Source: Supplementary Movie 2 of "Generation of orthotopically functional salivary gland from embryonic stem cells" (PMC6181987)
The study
The authors grow mouse embryonic stem cells as three-dimensional aggregates, treat them with growth factors and inhibitors, deliver the transcription factors Sox9 and Foxc1 by adenovirus, and culture the isolated outer layer with FGF7 and FGF10. They test how the resulting tissue, which they call iSG, compares with mouse salivary gland.

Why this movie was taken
It is one of three calcium recordings of iSGs in culture. The tissue was loaded with Fluo-4, a calcium dye (green, brighter when intracellular calcium rises), and imaged on a confocal microscope. Here it is treated with 10 µM carbachol, a drug that mimics acetylcholine; the companion movies use 100 µM carbachol, without or with atropine pretreatment. Single fluorescence panel. No clock, scale bar or labels are visible in the two frames checked; the frame interval, the moment of drug addition and the stem cell line used are not stated. About half the frames are repeats.

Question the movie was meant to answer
Does Fluo-4 fluorescence in the tissue change over the recording, and if so, where, when and how?

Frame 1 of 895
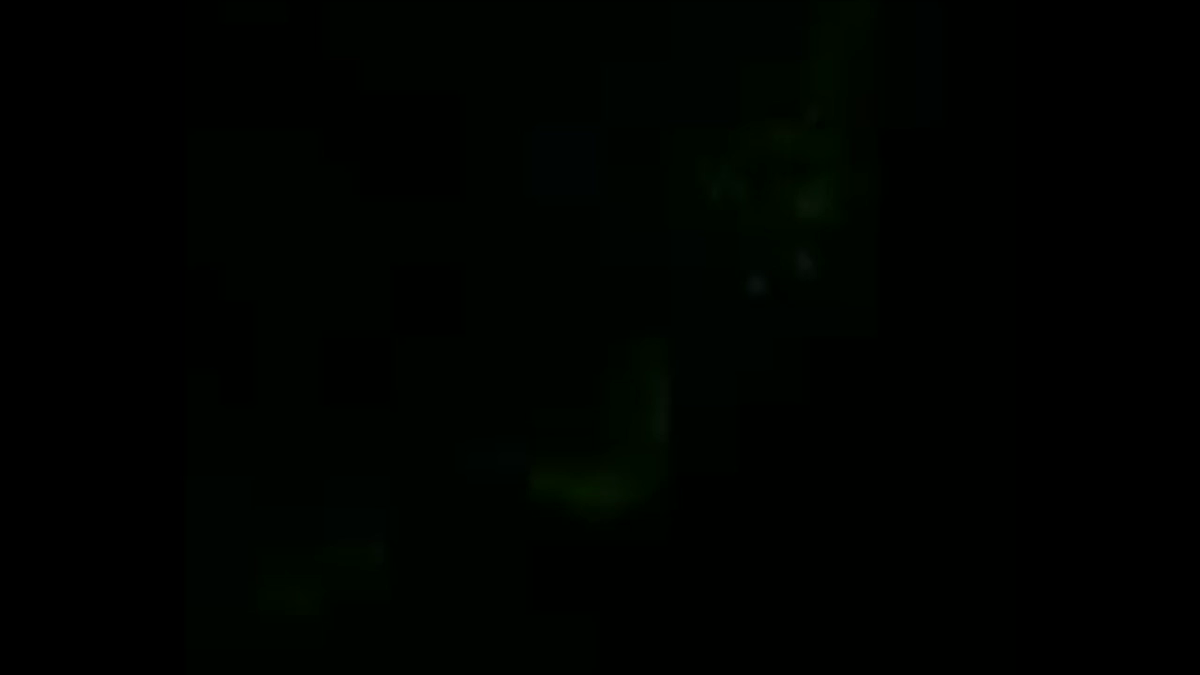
The tissue is an epithelial rudiment grown from mouse embryonic stem cells, and the experiment asks whether its cells can read a nerve-like secretory command. In native salivary glands, parasympathetic acetylcholine binds muscarinic receptors, mainly M3 with some M1, on acinar cells. Gq then activates phospholipase C, and IP3 releases calcium from the endoplasmic reticulum, with store-operated entry sustaining the rise. Calcium opens the apical chloride channel TMEM16A and basolateral potassium channels, and water follows the salt into the lumen, largely through aquaporin-5. Carbachol triggers the same pathway but resists cholinesterase, so a Fluo-4 rise would suggest that receptor, G protein and calcium store are linked in these cells. It would not by itself show secretion, or which cell type responds.

At this moment cytosolic calcium appears low: Fluo-4 is barely detectable across most of the tissue, as expected of resting cells. A faint curved band, perhaps the margin of an epithelial lobe, and a separate cluster of weak patches and small spots stand out slightly. These could be cells with higher resting calcium, more dye or thicker tissue; the compact spots may be dying cells or debris. One dim frame cannot separate low calcium from poor loading, nor show whether carbachol is already present.

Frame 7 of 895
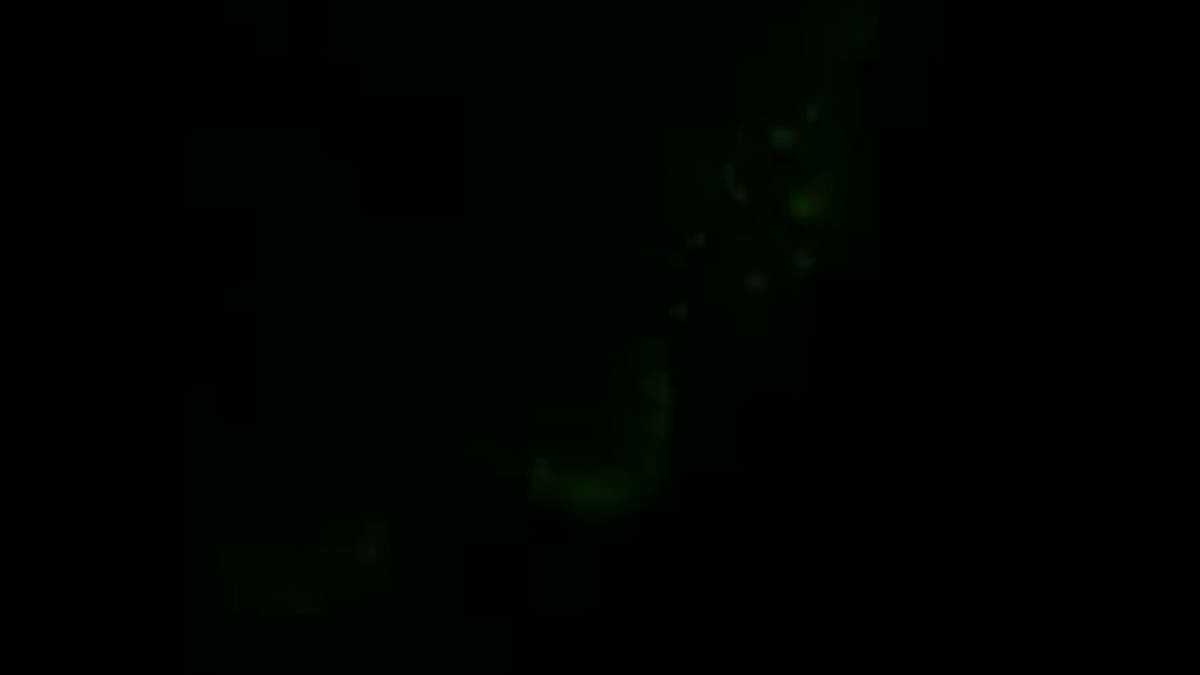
The tissue still appears to be at rest, with no coordinated calcium rise. Fluo-4 stays near the floor across most of the epithelium, and the curved band keeps its position and extent, brightening little if at all. In the neighbouring cluster, one patch looks somewhat stronger and several small spots are now distinct, some where nothing could be resolved before. They stay in place and appear separately, with no front passing from cell to cell.

A few cells could be releasing calcium spontaneously, or starting to answer carbachol at different latencies. However, video compression resolving faint detail in the opening frames would produce the same look, so I would not count this as a response. The fixed spots are probably individual cells or cell fragments with more dye or higher resting calcium, and they give a better baseline than the first frame.

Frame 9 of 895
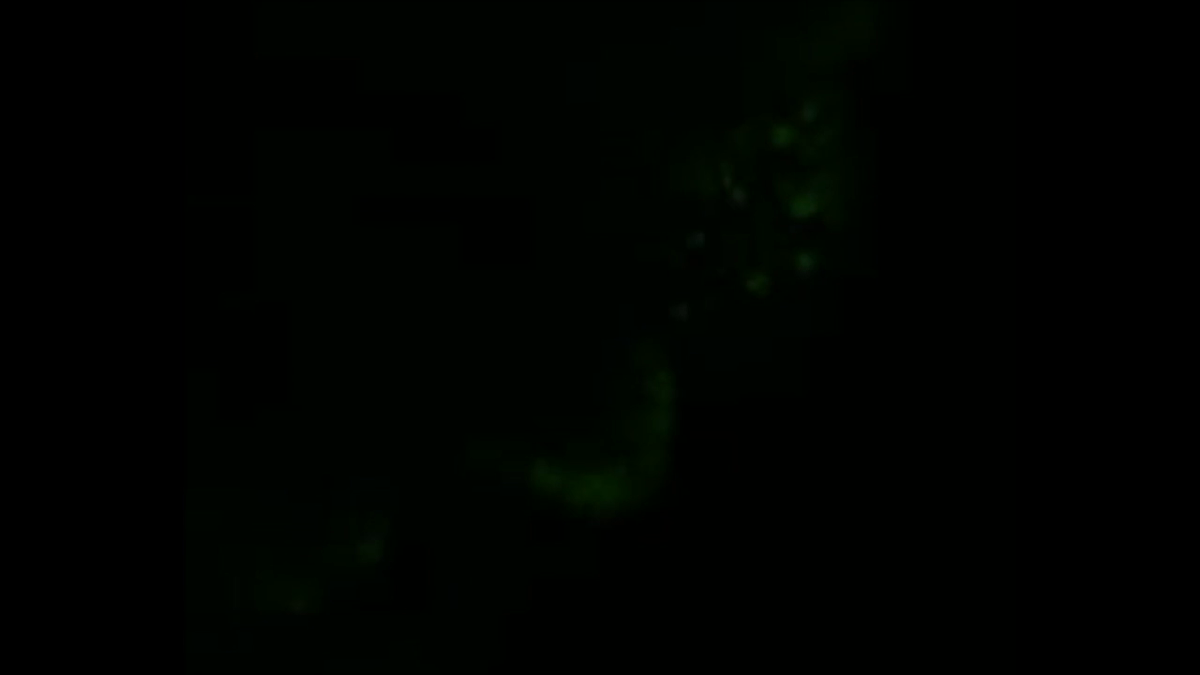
The tissue still shows no clear calcium response. Fluo-4 looks slightly stronger along the curved epithelial band and in several cells of the neighbouring cluster, and a faint patch on the band's far side also becomes easier to see. Most of this gain arrives in a single frame step, in separate regions together and without spreading from cell to cell.

Bath-applied carbachol could raise calcium in many cells at nearly the same time, since each would release its own stores, so synchrony alone does not rule out an early response. But outlines sharpen along with the brightening, and the darkest tissue stays dark, which fits video compression still filling in dim detail. Frame 7 was therefore not the reliable baseline I suggested. A real response should keep climbing, or rise and decay, in identifiable cells once this detail has settled. The band looks continuous, probably a cell layer seen edge-on, whereas the cluster resolves into separate cells or fragments.

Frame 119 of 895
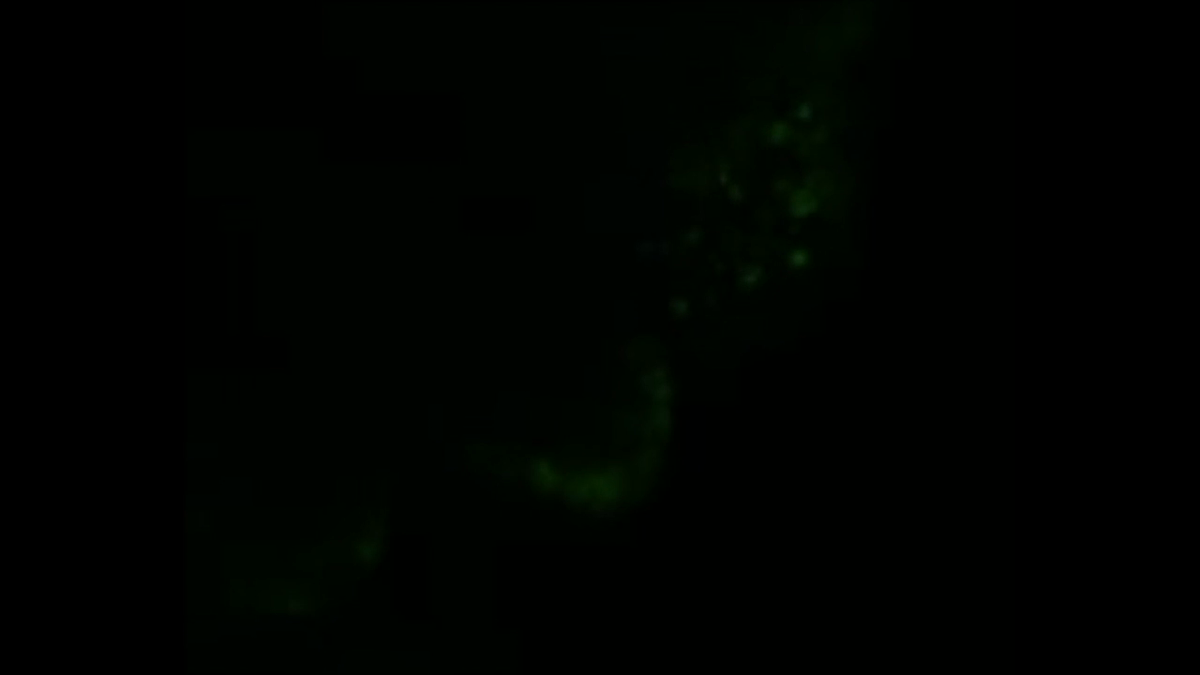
The epithelium is still near its resting calcium level, and no coordinated response to carbachol has appeared. The brightening around frame 9 did not keep climbing: Fluo-4 in the curved band and the cluster's diffuse cells stays almost level afterwards, which supports the compression explanation and makes this stretch a usable baseline. Either the drug has not yet reached these cells, or 10 µM has not yet produced a visible rise in them.

The small, compact cells are the exception. The one near the cluster's lower edge brightens little by little through the whole interval, by about a third, and the uppermost cell and the isolated cell between cluster and band creep upward too. Slow calcium leak or continuing dye uptake could do this, but so could slight refocusing, because the cluster's cells shift together by a small distance. The creep has no sharp onset and does not pass from neighbour to neighbour, so nothing here suggests a calcium wave.

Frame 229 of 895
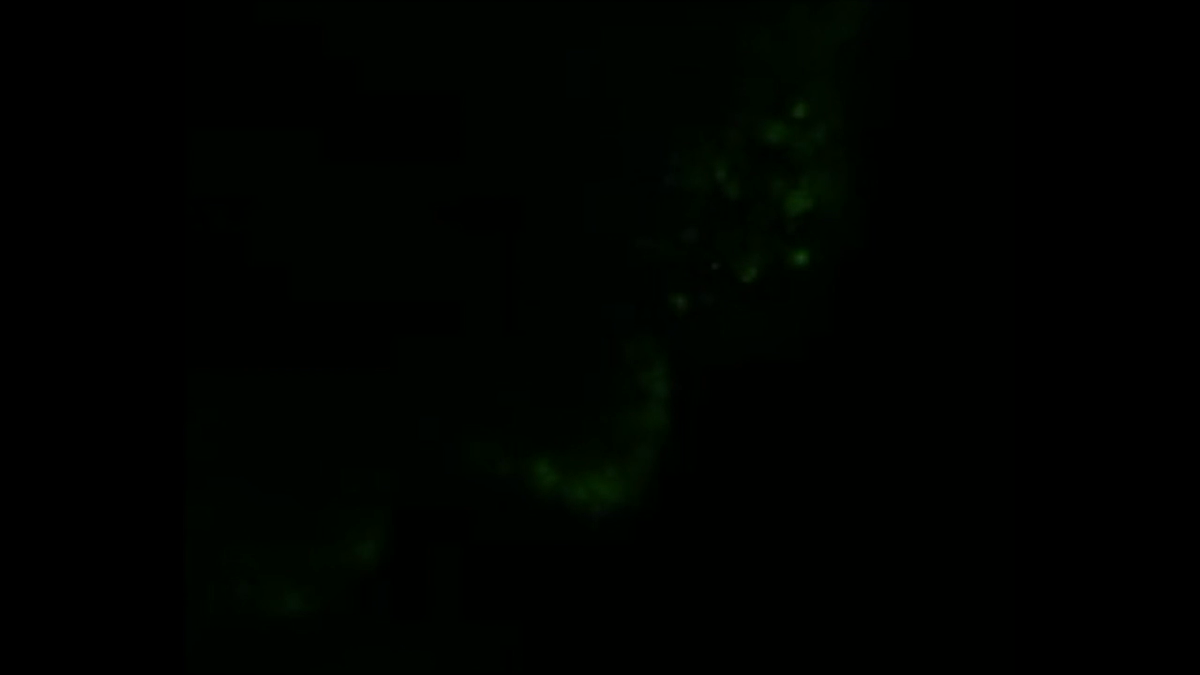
The epithelium remains at resting calcium, with no visible answer to carbachol. Fluo-4 in the curved band, the patch on its far side and the cluster's diffuse cells stays essentially level. The compact cells keep creeping upward: the one near the lower edge, the uppermost one and the isolated one each gain roughly a tenth to a fifth, with no spike and no decay. So slow and shared a drift is unlike a receptor-driven release. It suits continuing dye uptake, slowly rising calcium in poorly healthy cells, or a gradual change of focal position.

The cluster is slowly deforming: its lower cells edge away from the band while its upper cells shift sideways, so this is not simple drift of the whole field. These cells are probably more loosely held than the band. One tiny spot between them gradually becomes visible in the second half of the interval; it is smaller than the neighbouring cells, so a fragment moving into focus is likelier than a responding cell.

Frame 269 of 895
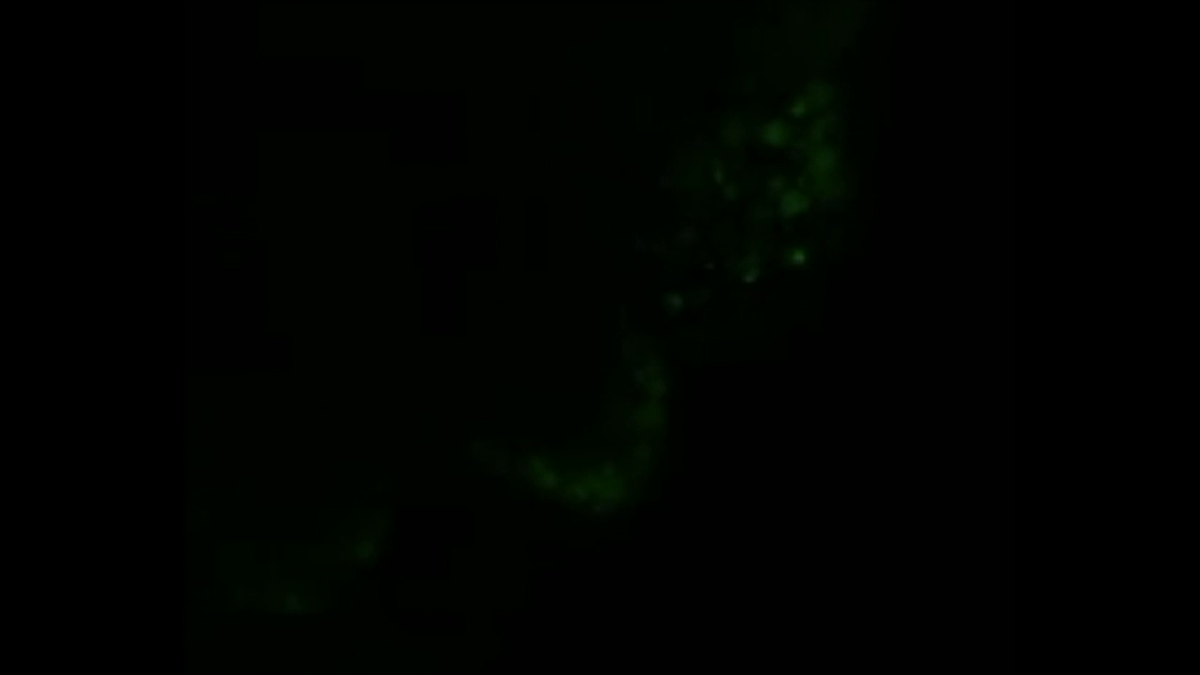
A group of cells along the outer margin of the cluster is now raising its Fluo-4 signal, the first change that looks like a real calcium response. The upper margin brightens first, around frame 256, then cells further down the same edge join by frame 262. By frame 269 they form a nearly continuous strip, while a neighbouring cell strengthens and a faint patch appears on the cluster's inner side. The gain builds over several frames and stays, so it exceeds flicker.

The compact bright cell and the curved band remain almost level, which argues against a change in illumination or exposure. Carbachol reaching the exposed edge first and releasing stored calcium through muscarinic receptors would probably produce this order, though calcium or IP3 passing through gap junctions could too. The cluster is still deforming slightly, so cells rising into focus remain possible. The band's silence could mean later drug arrival, fewer receptors or poorer dye loading.

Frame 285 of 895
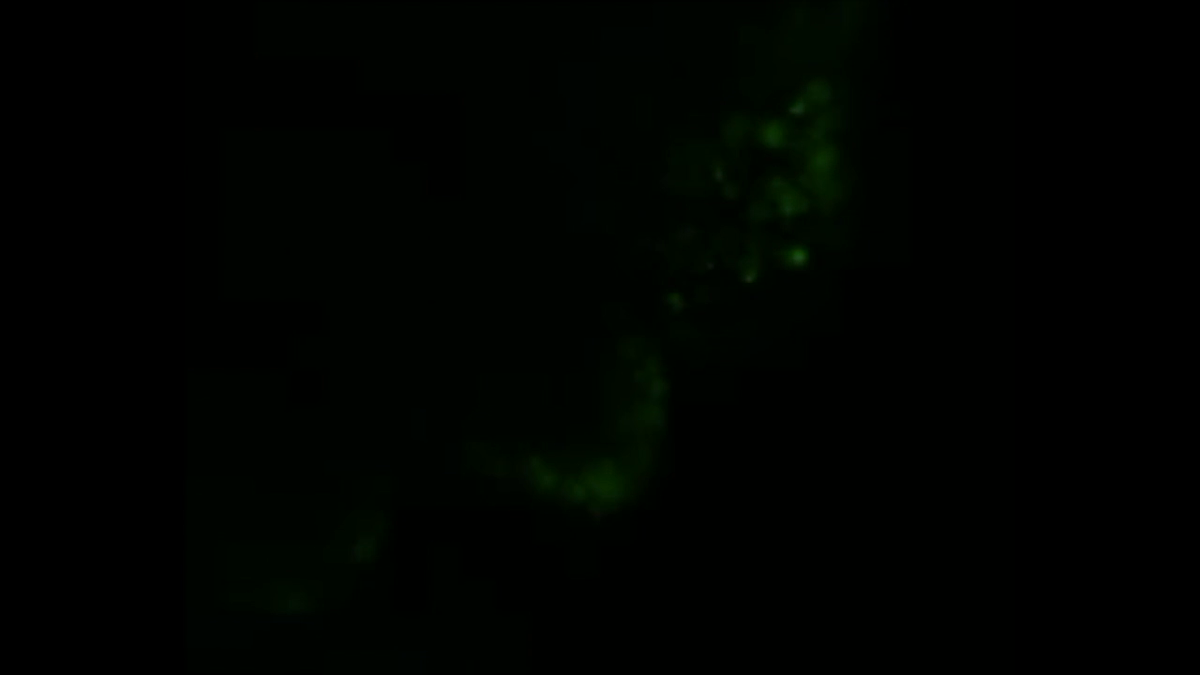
Calcium is still rising in the cluster, and the response now takes in more than its outer edge. Fluo-4 strengthens step by step in the marginal strip, most in its middle part, while cells just inside it brighten and the faint patch beside them becomes a distinct cell or small group. The compact bright cell, until now only creeping upward, climbs sharply from about frame 275 and gains roughly half within ten frames, so it is probably a living, responsive cell rather than a fragment or a permanently overloaded one.

None of these cells has fallen back. The steady climb suits continued muscarinic stimulation, with store release probably backed by calcium entry, although the movie cannot separate the two. Inward drug penetration or different cell sensitivities could explain the staggered recruitment; no clean wavefront links neighbours. Cell positions barely change, making refocusing a weaker explanation.

The curved band is joining as well. Its upper limb, the part nearest the cluster, starts to brighten around frame 271 and its bend around frame 277, and both stand about a quarter above rest by frame 285. The rise begins before the step at frame 285 in which compression redraws detail, so it is probably a real response.

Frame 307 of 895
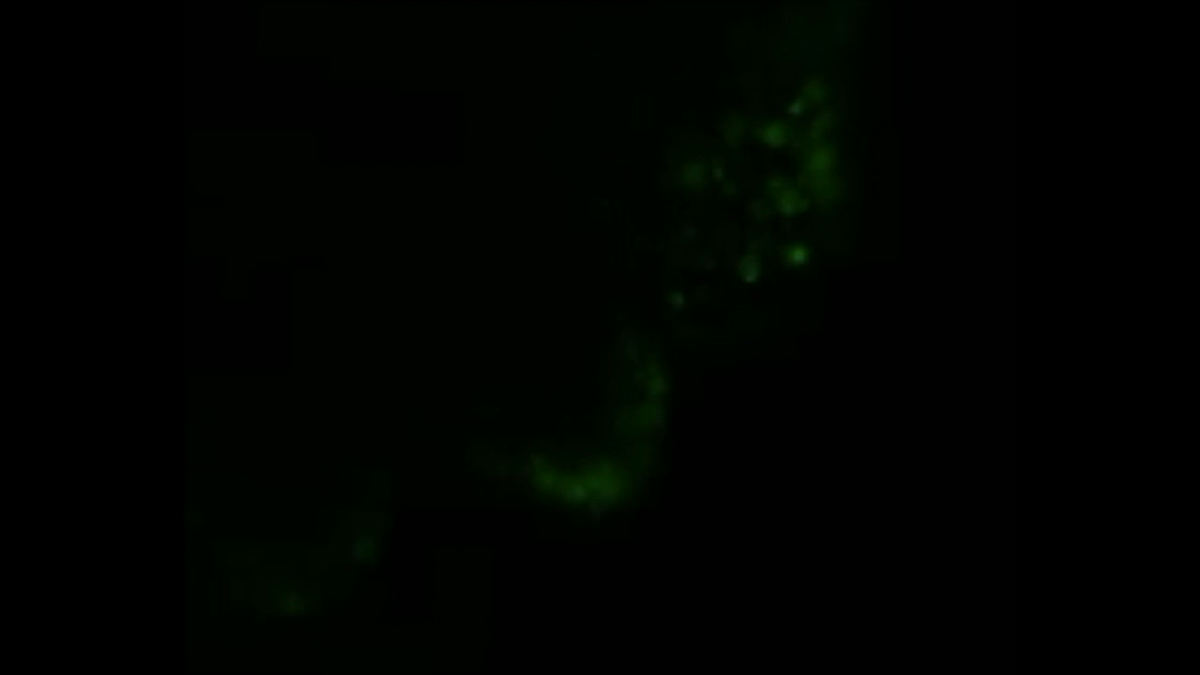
Calcium is now rising along the whole curved band and is beginning to rise beyond it. The upper limb and the bend both climb steadily, to about 1.5 and 1.6 times their resting Fluo-4 signal by frame 307. The limb reaches half of its rise by about frame 284 and the bend by about frame 290, and the patch on the band's far side starts to brighten only around frame 301.

In the cluster, recruitment moves to cells that had been quiet. A small cell near the lower edge, at first bright only at one end, fills out into a whole cell body by about frame 300. The inner-side patch fires twice: it jumps at frame 291, sinks part of the way back by frame 301, then jumps higher at frame 305, as two separate store releases would do. The marginal strip that responded first has levelled off without falling back, probably because release and entry now roughly balance calcium removal.

The order, from cluster margin to upper limb to bend to far-side tissue, follows distance from the cluster's outer edge. No sharp front is seen crossing the dim tissue between them, so the delay more likely reflects drug arrival, or lower sensitivity, than cell-to-cell spread.

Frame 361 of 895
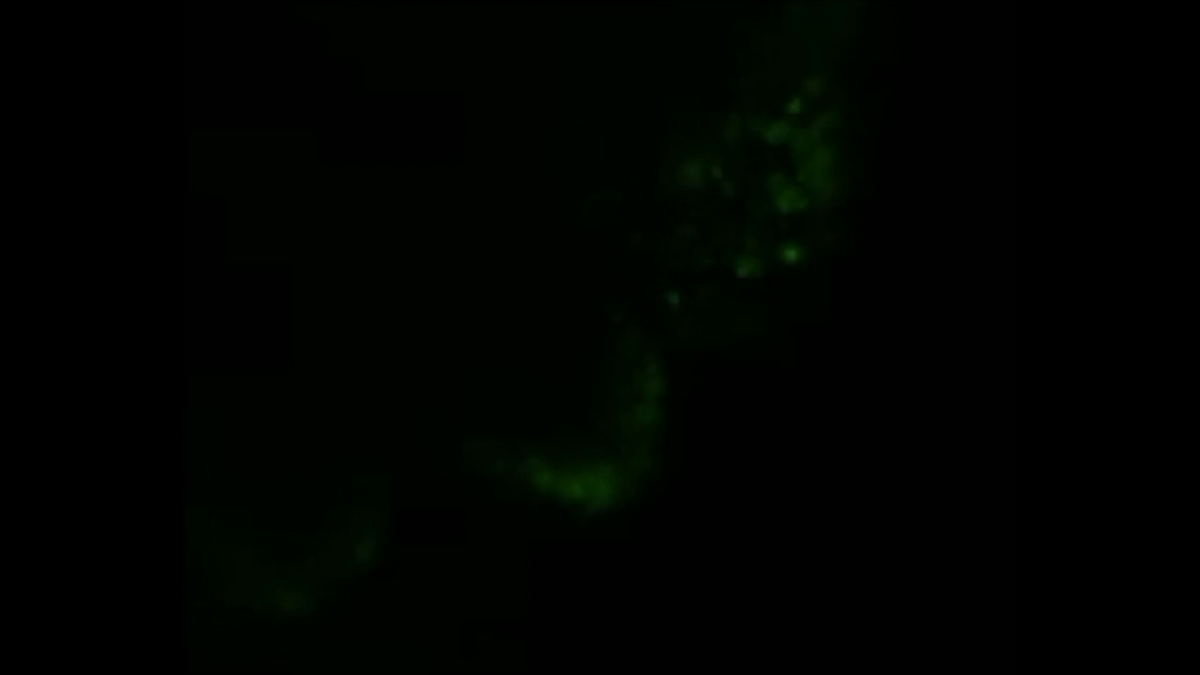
The tissue reaches its calcium peak and begins to come down. The cluster peaks at about frame 307, roughly two thirds above rest. The band's bend peaks later, at about frames 320-335, and the far-side patch last, at about frame 335, some 40% above rest, so the late starters are also late to turn. By frame 361 the cluster's margin and compact cell have lost about a third of their gain and the bend about a fifth. Pumps probably now remove calcium faster than depleted stores and entry supply it, and receptor desensitisation may add to this. Bleaching is unlikely to be the main cause, because these regions did not fade at this pace before they responded.

Most cells show one rise and the start of one fall, with no clear oscillation here. The cluster is also changing shape: its lower cells shift slightly inward, and from about frame 334 the recently filled lower cell separates into a small bright spot beside a more diffuse body. This is probably two overlapping cells or a changing focal plane, so part of the margin's fading could be movement too. Contraction or fluid secretion could move cells, but neither is shown here.

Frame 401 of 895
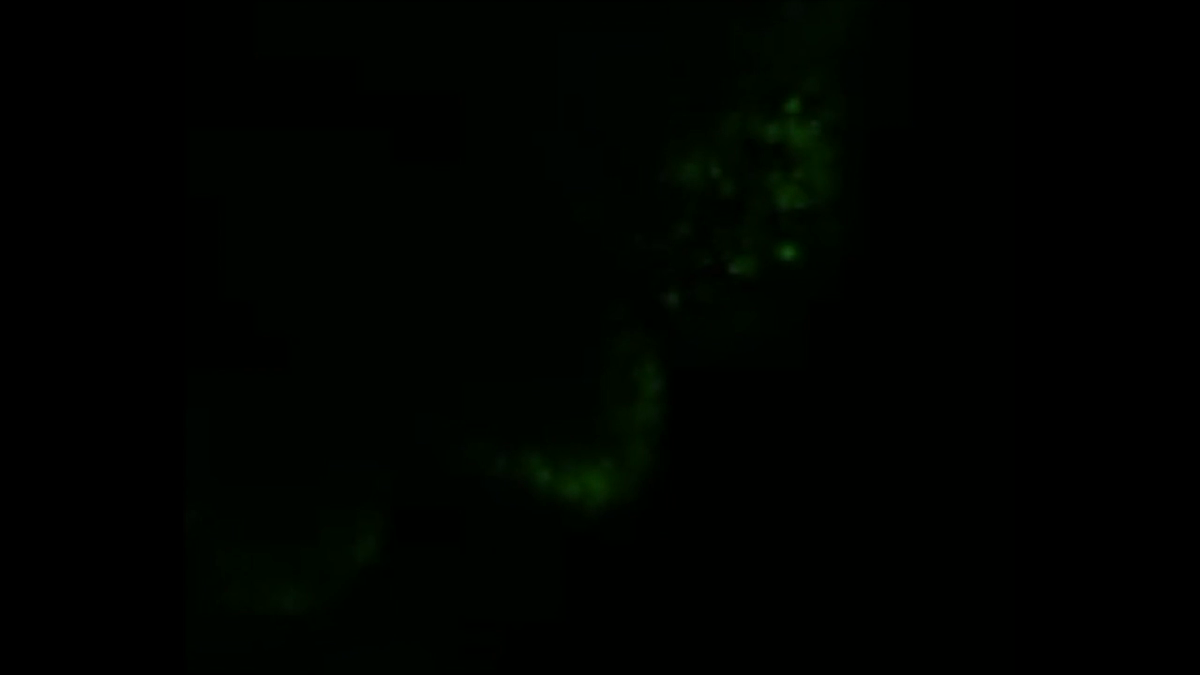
One cell, or small group, just inside the cluster's upper margin fires two large calcium spikes while the rest of the tissue clears its calcium. It brightens abruptly at frame 363 to well above anything it reached in the first rise, decays to its previous level by about frame 379, then fires again at frame 401, slightly more weakly. Each spike rises within a few frames and falls more slowly, in the same place, while its neighbours do not follow. Movement, illumination or compression would not repeat that shape in one cell. Cyclic release through IP3 receptors and reuptake by SERCA is the likeliest cause. Isolated salivary acinar cells oscillate in this way at low agonist (PMC8352588), but a salivary duct line also oscillates under carbachol (PMC5310762), so the spikes do not identify the cell type.

Elsewhere the fall continues. The middle of the margin keeps about two fifths of its gain and the bend about half, while the compact bright cell hardly changes over this stretch. The far-side patch falls as well. Cells therefore differ in how fast they clear calcium, and no new region is recruited.

